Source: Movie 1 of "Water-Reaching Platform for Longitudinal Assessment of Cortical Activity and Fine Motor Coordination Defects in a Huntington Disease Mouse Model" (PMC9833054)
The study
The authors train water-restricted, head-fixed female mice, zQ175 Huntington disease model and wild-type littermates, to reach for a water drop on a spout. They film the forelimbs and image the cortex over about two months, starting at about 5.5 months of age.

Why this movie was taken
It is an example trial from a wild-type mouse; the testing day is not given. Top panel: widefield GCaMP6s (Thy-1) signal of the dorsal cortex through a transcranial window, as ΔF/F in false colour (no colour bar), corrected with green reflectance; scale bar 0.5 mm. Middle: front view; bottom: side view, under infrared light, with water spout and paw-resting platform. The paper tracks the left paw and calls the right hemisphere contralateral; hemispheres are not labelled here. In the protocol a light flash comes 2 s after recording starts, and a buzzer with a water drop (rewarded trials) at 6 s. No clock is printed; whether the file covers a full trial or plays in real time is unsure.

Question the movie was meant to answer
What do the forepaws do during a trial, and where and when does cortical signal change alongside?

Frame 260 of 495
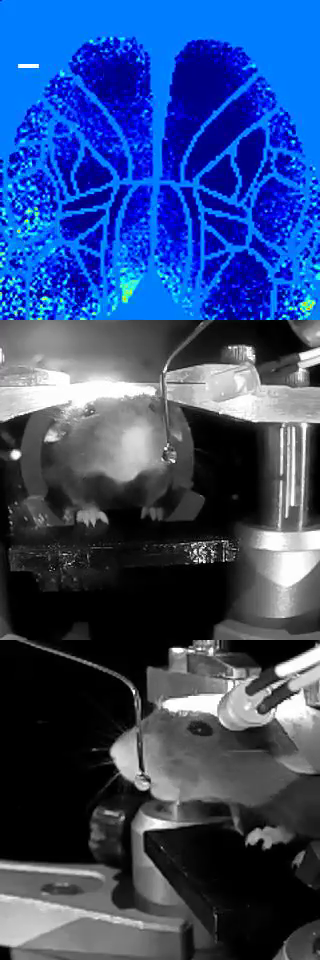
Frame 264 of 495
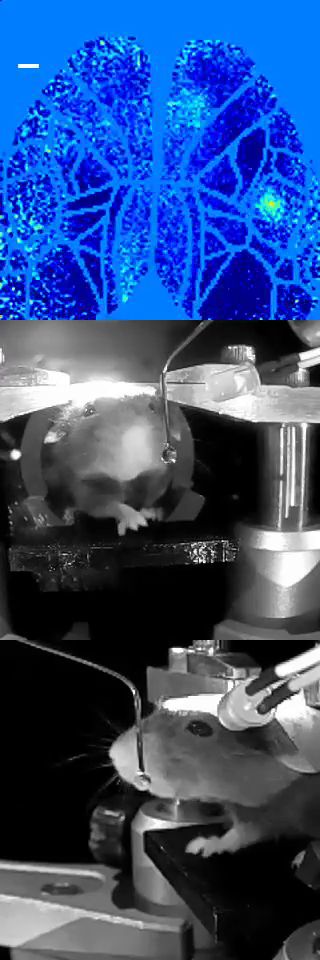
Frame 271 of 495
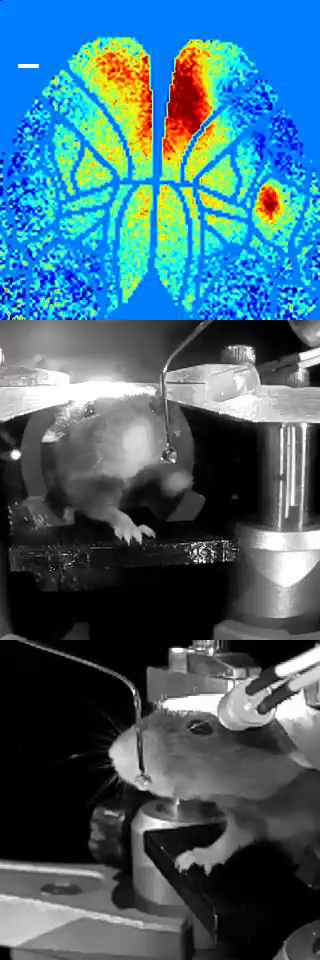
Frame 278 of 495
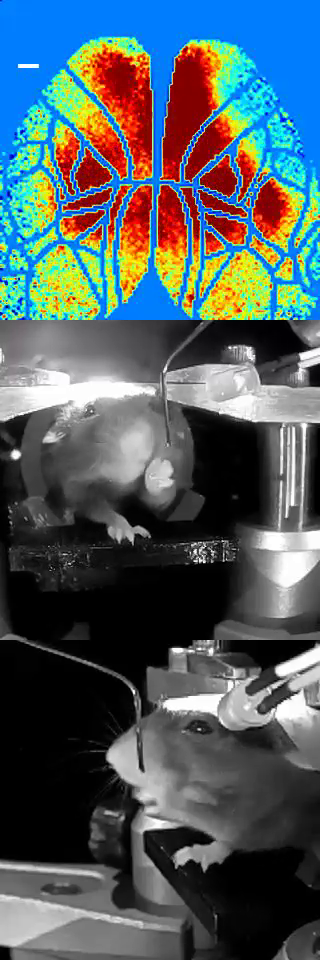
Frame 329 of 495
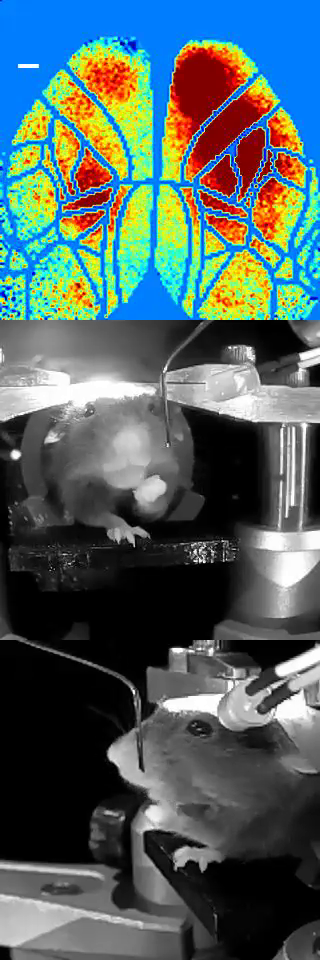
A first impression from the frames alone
Anterolateral frontal cortex is left out of the reach, then recruited during licking. Seen: at 278-283 the leader's medial frontal, primary motor and limb sensory cortex are saturated, while the adjoining anterolateral cortex stays much lower behind a sharp border. It then fills in through 297-325 as the jaw cycles. Established: anterolateral motor cortex contributes to planning and executing licking. Inference: one trial appears to separate a reach module from a lick module and shows a handover between them. GCaMP6s lag or activity spreading from neighbouring cortex could also produce a late rise.

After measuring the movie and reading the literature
Face cortex joins late, when paw meets mouth
In one trial of one wild-type mouse reaching for a water drop, forelimb cortex lit up first and a strip of face-and-mouth cortex rose about a third of a second later, as the paw reached the mouth and the jaw began to cycle, much as is already known for these areas; the cause is untested.

Two movies were available: one wild-type trial and one Huntington-model trial. The tests that would settle the idea, reaching without drinking and drinking without reaching, are not among them.

What is seen. When the wild-type mouse takes a water drop and brings it to its mouth, medial frontal, forelimb and barrel cortex are at half their rise by frames 268-272. A lateral strip in the contralateral hemisphere, spanning lateral motor cortex and mouth and nose sensory cortex, gets there at 287-288 in 4 of 4 regions. The other hemisphere shows this clearly in only 2 of 4. The strip is not silent during the reach: a slow rise begins then and steepens at 280-290. The sharp border is a gradient exaggerated by clipped colours. The paw meets the mouth near 284, and a mouth rhythm of about 9 Hz starts at 283-290.

What speaks against a separate mouth response. A delayed, smoothed mix of neighbouring areas already explains the strip well (R2 0.985). Adding one step without delay does slightly better, and the best step falls at 283 and 286 in the two hemispheres, near mouth contact. Neighbouring barrel cortex falls while the nose area rises more than fourfold, so I favour recruitment over spread, at about 55% against 25%. In the HD movie the strip again stays low during strong forelimb activity, but the late rise is weak, and the contralateral strip does not follow mouth rhythm (r -0.53). One animal per genotype says nothing about disease.

What the first reader overstated. There is no handover: contralateral forelimb cortex stays at ceiling while the paw is held up. The late zone is probably not ALM, whose published position lies in the early zone on my estimated coordinates. Licking itself is doubtful; the paper says tongue protrusions were not evident. Its HD mouth-area peaks are no smaller in unrewarded or failed trials, though these ignore timing and include grooming. Nor is a contralateral bias general: WT mouth-area peaks are about equal on both sides.

What is known. The paper pictures the staging in Fig 5A but, in the passages read, does not discuss it. The nearest opened work, PMC13104950, reports that lateral oral-manual cortex is later and more sustained than forelimb cortex as mice bring food to the mouth; tongue-jaw cortex was mapped at about the same place. What is left is a widefield example from one water-reaching trial. Touch, water and jaw command start together and cannot be separated here.

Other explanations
1. Indicator lag or spread from neighbouring cortex as main cause: about 25%. For: lag model R2 0.985; graded edge; clipped right forelimb signal hides its true course. Against: right barrel falls 4.9 to 3.9 (283-325) while adjacent sspn rises 1.1 to 5.0; left sspfl falls 5.0 to 4.3 while left sspm rises 1.1 to 3.3; Movie 2 has about 0.8 s of strong forelimb signal with little lateral rise.

2. Signal locked to paw lift or held posture, independent of mouth: about 15%. For: slow rise starts with the reach; paper's HD sspm peak is larger on unrewarded reaches than on successes and similar on fails and successes. Those peaks ignore timing, and unrewarded trials include grooming over 10 s. The paper also says amplitudes after the cue were lower in unrewarded than successful trials, data not shown.

3. Haemodynamic or motion artefact: about 5%. Green signal was subtracted; jaw-rate ripple in Movie 2 is 0.25-0.5 ΔF/F (std) across areas, against a rise of about 3-4.

Within the best reading, touch of paw/water on the face versus jaw motor command is not separable: they begin within about 6 frames.

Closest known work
Nearest opened: PMC13104950 (selected passages). Forelimb M1/M2 spiking peaks around transport-to-mouth; LOM is relatively delayed and sustained during oromanual/ingestion. Same order, probably same place. Different: food handling, electrodes, no reach to a spout. Left as new: only a widefield view in a water-reach trial, including mouth and nose S1.
PMC6859494 (selected passages): tongue-jaw M1 mapped and needed for contralateral licking, distinct from ALM; no reach.
PMC12136752 (only abstract available): rostral forelimb-orofacial area activity follows hand-assisted eating; no water reach.
PMC8285666, PMC10255067: search entries only, not opened; orofacial cortex in delayed licking, ALM face/mouth field in licking versus forelimb actions.

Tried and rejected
Repeated frames: 4 per movie, too few. Clipping as the whole effect: lateral ROIs stay below the ceiling. Scatter/lag as sole cause: not rejected, only made less likely. Jaw-phase coupling: right strip in Movie 1 ripples mainly at 12.5 Hz, not 9 Hz; left and medial areas and all of Movie 2 ripple near jaw rate, so not area-specific. Single-ROI break fits were unstable in the left hemisphere and sspm. My earlier claim that the strip fades while mouth movement is unchanged is withdrawn: side-chin rhythm persists, but front-mouth rhythm size falls from about 10 to 4.5.

